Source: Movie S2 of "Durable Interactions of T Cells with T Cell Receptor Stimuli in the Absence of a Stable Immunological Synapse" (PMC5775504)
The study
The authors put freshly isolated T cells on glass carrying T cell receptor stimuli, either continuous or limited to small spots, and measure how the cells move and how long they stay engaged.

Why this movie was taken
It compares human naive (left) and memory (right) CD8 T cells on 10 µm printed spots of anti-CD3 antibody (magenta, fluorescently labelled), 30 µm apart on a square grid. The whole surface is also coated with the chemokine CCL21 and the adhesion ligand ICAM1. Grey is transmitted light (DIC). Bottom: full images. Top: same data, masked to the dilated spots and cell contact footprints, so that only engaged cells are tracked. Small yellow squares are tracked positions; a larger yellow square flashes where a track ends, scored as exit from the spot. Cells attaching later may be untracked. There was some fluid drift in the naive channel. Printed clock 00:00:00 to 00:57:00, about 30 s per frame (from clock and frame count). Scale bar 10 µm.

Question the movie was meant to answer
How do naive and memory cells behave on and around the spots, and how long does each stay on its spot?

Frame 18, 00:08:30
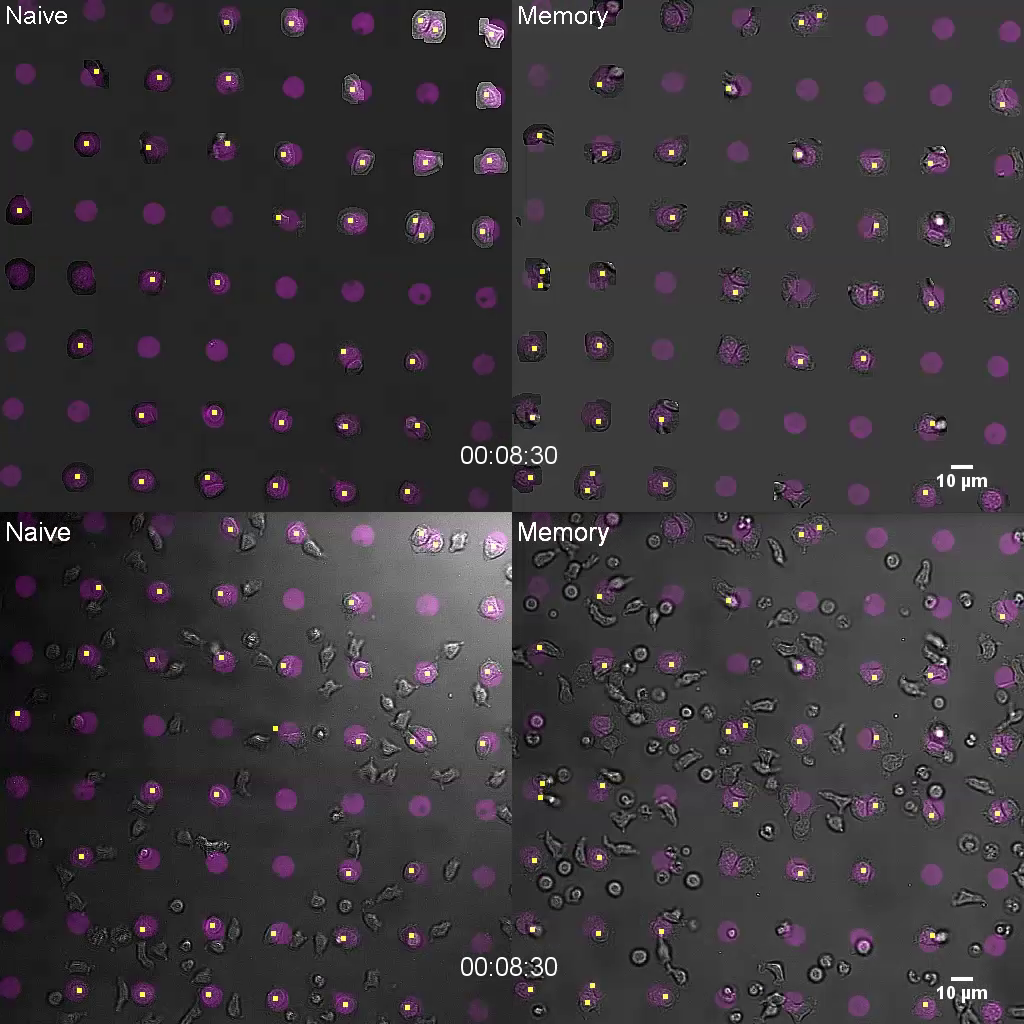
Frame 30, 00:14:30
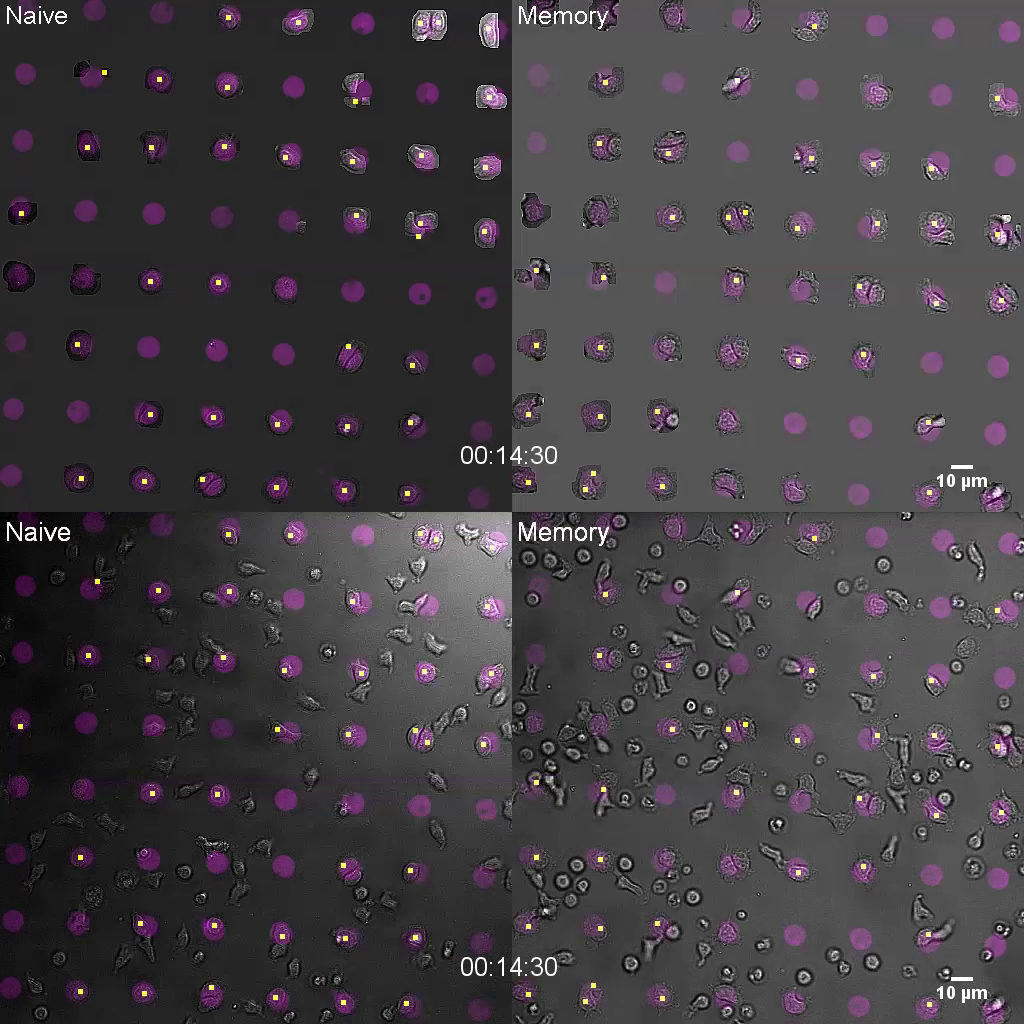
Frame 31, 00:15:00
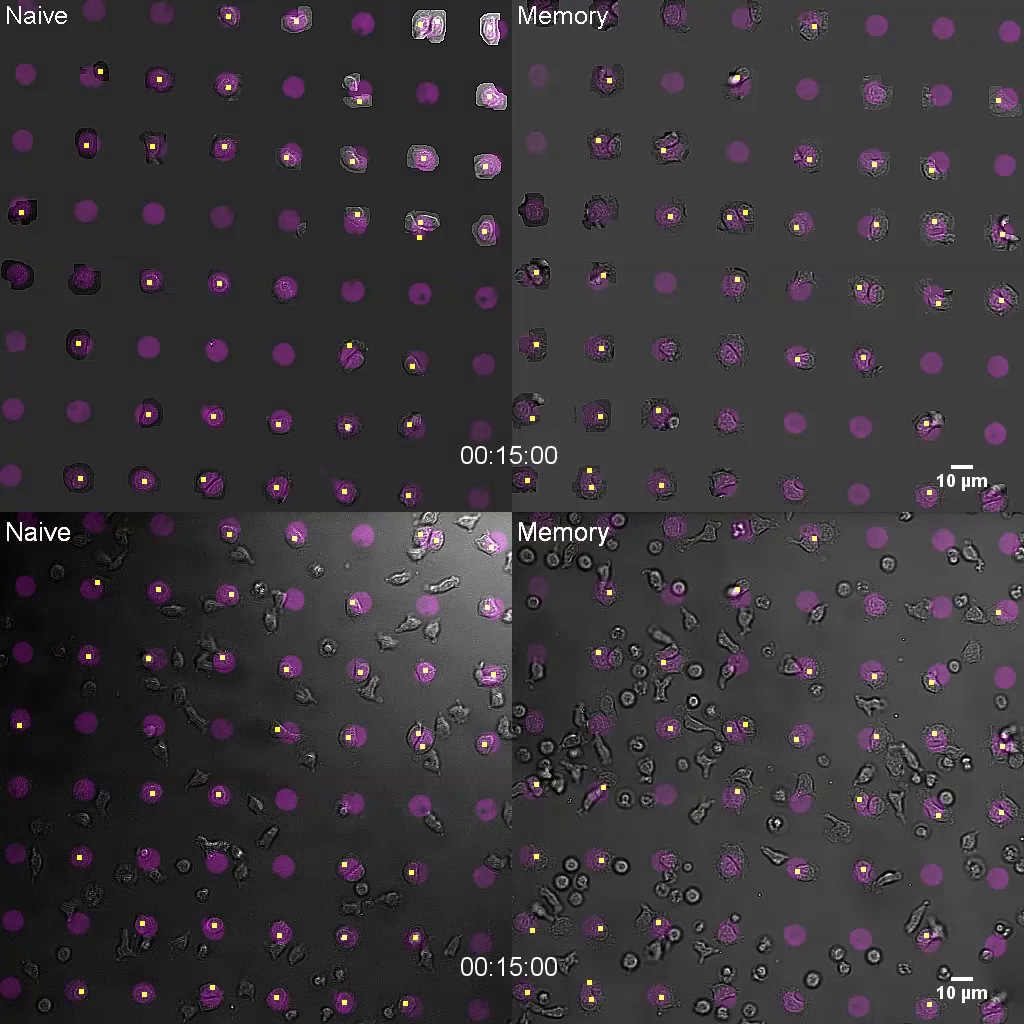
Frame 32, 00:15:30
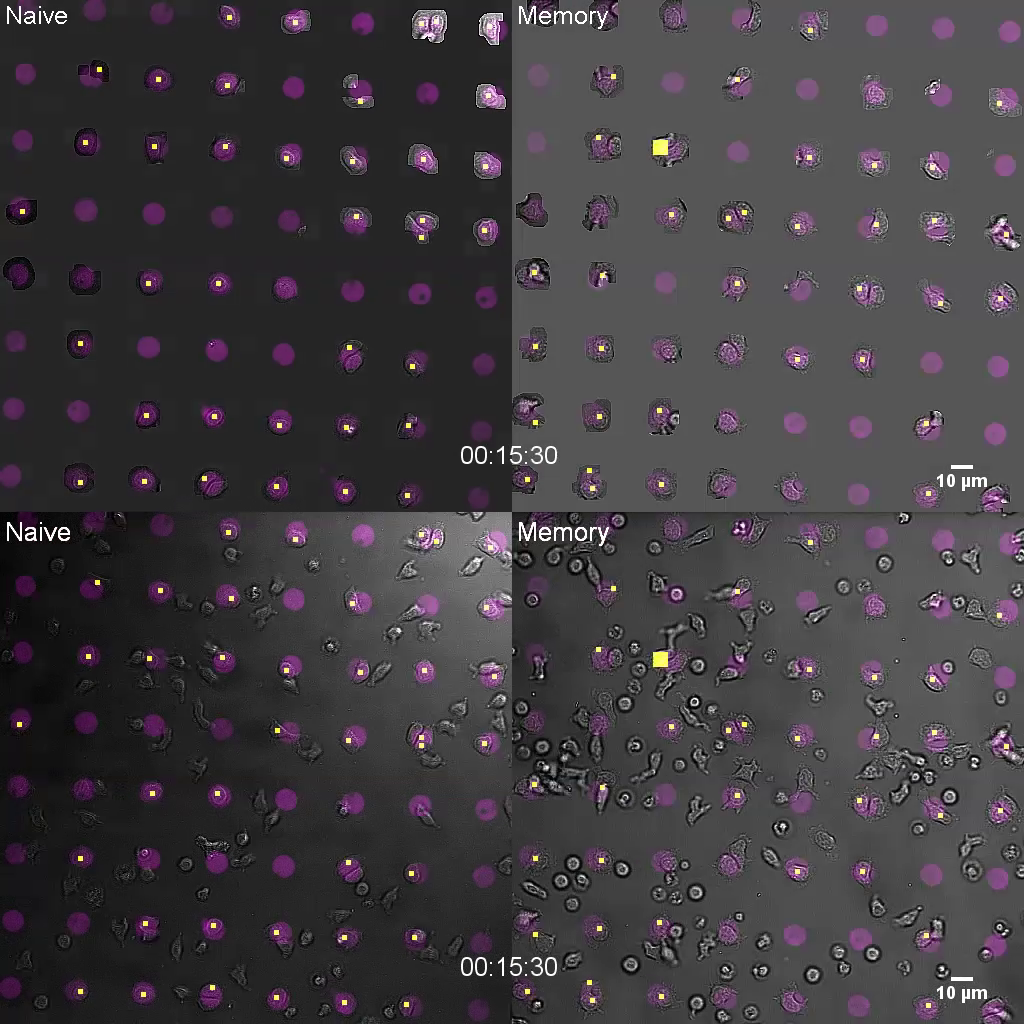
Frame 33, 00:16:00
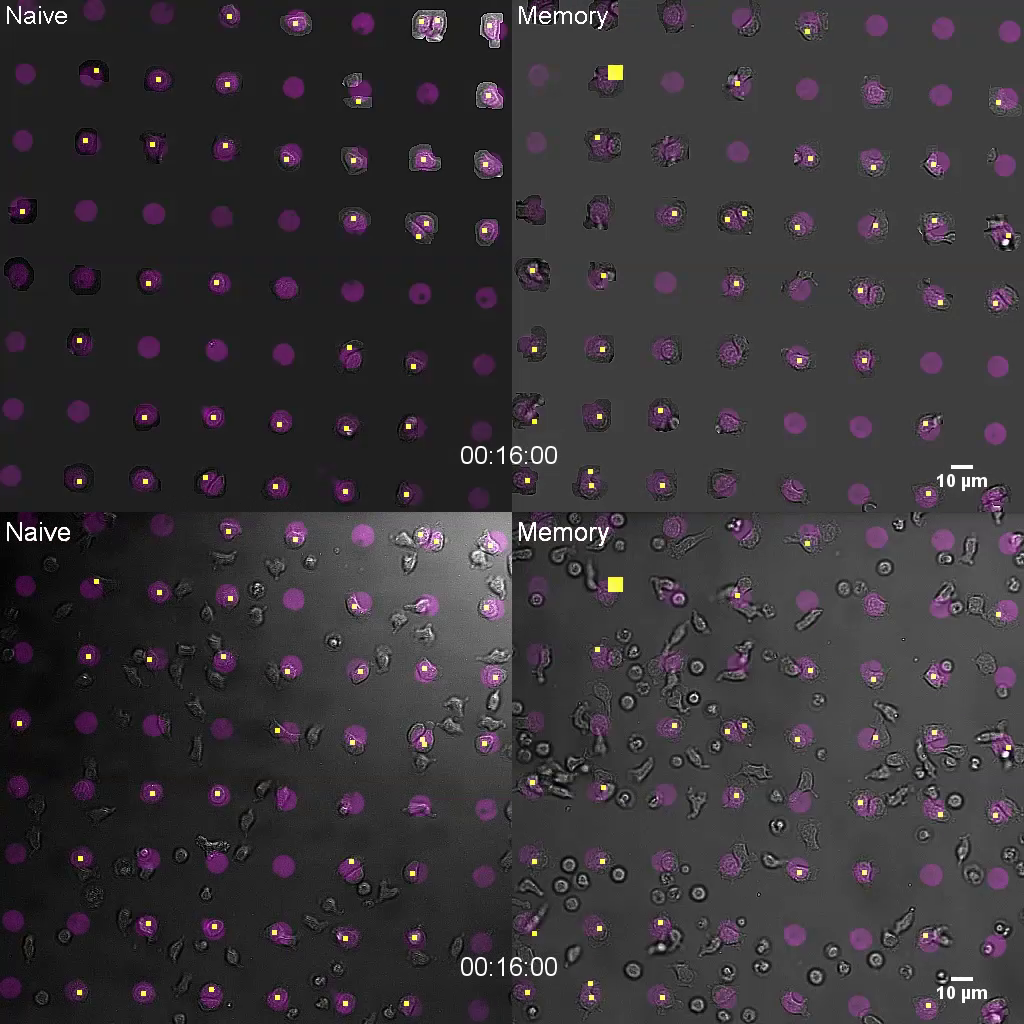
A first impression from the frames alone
Naive cells on shared spots appear to orbit each other slowly, in opposite senses on two spots. Seen: on the row 8 spot a straight chord divides the contact from about frame 14, and its orientation changes repeatedly. The tracked position there moves from upper left (about 14:30 to 18:00), to lower left (about 37:00 to 45:00), to the bottom (about 50:00 to 57:00). On the row 4 spot the two-marker axis tilts from near vertical towards horizontal between 13:00 and 22:00. After one track is lost, the remaining marker goes from the bottom (about 39:00 to 45:30), to the left (48:30 to 51:00), to the top (57:00). The senses are opposite, and a top-row naive pair stays side by side, so field rotation or fluid drift does not easily explain it. Inference: each cell keeps protruding but is confined by the spot edge and its neighbour, so motility becomes rotation. That would be retention without arrest. The chord could instead be the raised body of one polarized cell turning in place.

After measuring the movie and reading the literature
Paired naive T cells turn around shared spots
On two of four small stimulatory spots shared by two naive T cells, the border between the cells turned by more than half a revolution, with reversals and in the same net direction; the opposite directions first reported came from the tracking marker jumping from one cell to the other.

In two of four naive pairs measured, the border between two T cells sharing a 10 µm anti-CD3 spot turned by more than 180 degrees. None of three memory pairs did. The tests that would show that the cells drive each other, two-colour labelling and comparison with matched lone cells, cannot be run on this movie, and the test for persistent turning was only marginal.

On both named spots two cells meet along a sharp dark border. On the row 8 spot a second cell arrives at frames 12-13, so the chord is a cell-cell border. Followed without the yellow markers, that border turned 228 degrees clockwise in 50 min; on the row 4 spot it turned 342 degrees clockwise in 57 min. Both reversed at times. Two other naive pairs stayed almost still (+42 and +6 degrees), and the code recovers an added 160 degree rotation to within 4 degrees. Drift or field rotation cannot give that contrast.

The reported opposite senses are a tracking error. The marker crosses to the other cell at frames 69-72 and 98-100 on the row 8 spot, and around frames 91-99 on the row 4 spot, where the border meanwhile turned the other way. The authors acknowledge track switching. The naive full view also runs 10 frames (5 min) behind the masked view under the same clock, so the two views are not a repeat.

Several results count against a strong reading. The sign-flip p is 0.04-0.10 per spot, on spots chosen by eye. Successive steps are weakly correlated, and one memory pair wanders nearly as much over 12 min as the row 8 pair. On the row 4 spot one cell mostly slid off for about 5 min before returning.

The best explanation, by inference, is ordinary kinapse motility held by the spot. The authors' lone naive cell on a 20 µm spot makes about 4.6 clockwise circuits in 118 min, so a neighbour is not required; their lone cell on a 10 µm spot wanders both ways. Lone-cell markers wind in both senses, which speaks against a common handedness.

The source paper already reports retention without arrest and crawling along the spot circumference. It excluded shared spots from its motility measures, and I found no report or plot of pair turning. Rotation of confined cell pairs is known in other cells. Nine searches returned no T cell example. What remains new is a small, two-pair case of a known behaviour, with its cause untested.

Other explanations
1. Coordinated pair rotation driven by coupling between the cells, as in other cell doublets: about 15%. For: exponents above 1, clockwise bouts over 150 deg. Against: marginal p, weak step correlation, reversals, 2 of 4 pairs still, and a lone cell can orbit too. The needed test (labelled pairs against matched lone cells) cannot be run here.
2. One shared handedness (clockwise): about 5%. For: both turning pairs and the mmc5 cell. Against: r1c7 and memory r5c6 drift CCW; lone-cell marker windings in Movie S2 have both signs (for example -1079, -418, +724, +1183 deg; several tracks include steps over 90 deg, so values are rough).
3. Tracking artefact: correct for the reported marker orbits and opposite senses; excluded for the border angle, which ignores the markers.
4. Field rotation, drift or flow: under 3%. Spots stay fixed and two pairs in the same field keep their angle.
5. One polarized cell's raised body: excluded on these two spots, where two cells are seen meeting or parting.

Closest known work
Nearest opened: PMC5775504 (source; passages, figures, supplement): same cells and spots; already has a lone cell crawling around the spot edge and retention with motility; excludes pairs. What is left as new is only the turning of the border in 2 of 4 naive pairs.

PMC10259515 (opened, passages): zebrafish hair-cell pairs rotate by 180 deg or less in vivo; reviews in vitro cell-pair rotation (Brangwynne 2000, Huang 2005, Camley 2014, Segerer 2015; those not opened) as needing motility, confinement and adhesion. Same: two touching confined cells turn about each other. Differs: adhesive tissue cells with persistent turning, not T cells on a TCR stimulus.

PMC3954838 (opened, passages): CD4 T cells on anti-CD3/CD28 spots in an ICAM-1 field; stable single-cell arrays and division; no pair rotation in the passages read.

PMC9943890 (search abstract only, not opened): rotation of epithelial colonies.

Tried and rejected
- Marker path as orbit angle: rejected, markers hop between cells.
- Opposite senses: rejected, both net clockwise.
- Masked and full views as replicates: rejected, same data 10 frames apart.
- First border fit: false jumps found by overlay, replaced by a smoother fit.
- Clear persistence: not reached, p 0.04-0.10.
- Naive-only turning: not supported, too few pairs and one memory pair wanders about as much over 12 min.
- Common handedness: lone-cell windings have both signs and are noisy.
- Not run: border S-shape against handedness (resolution poor), a random-walk null for the MSD exponents, blind selection of all pairs, matched lone-cell comparison.

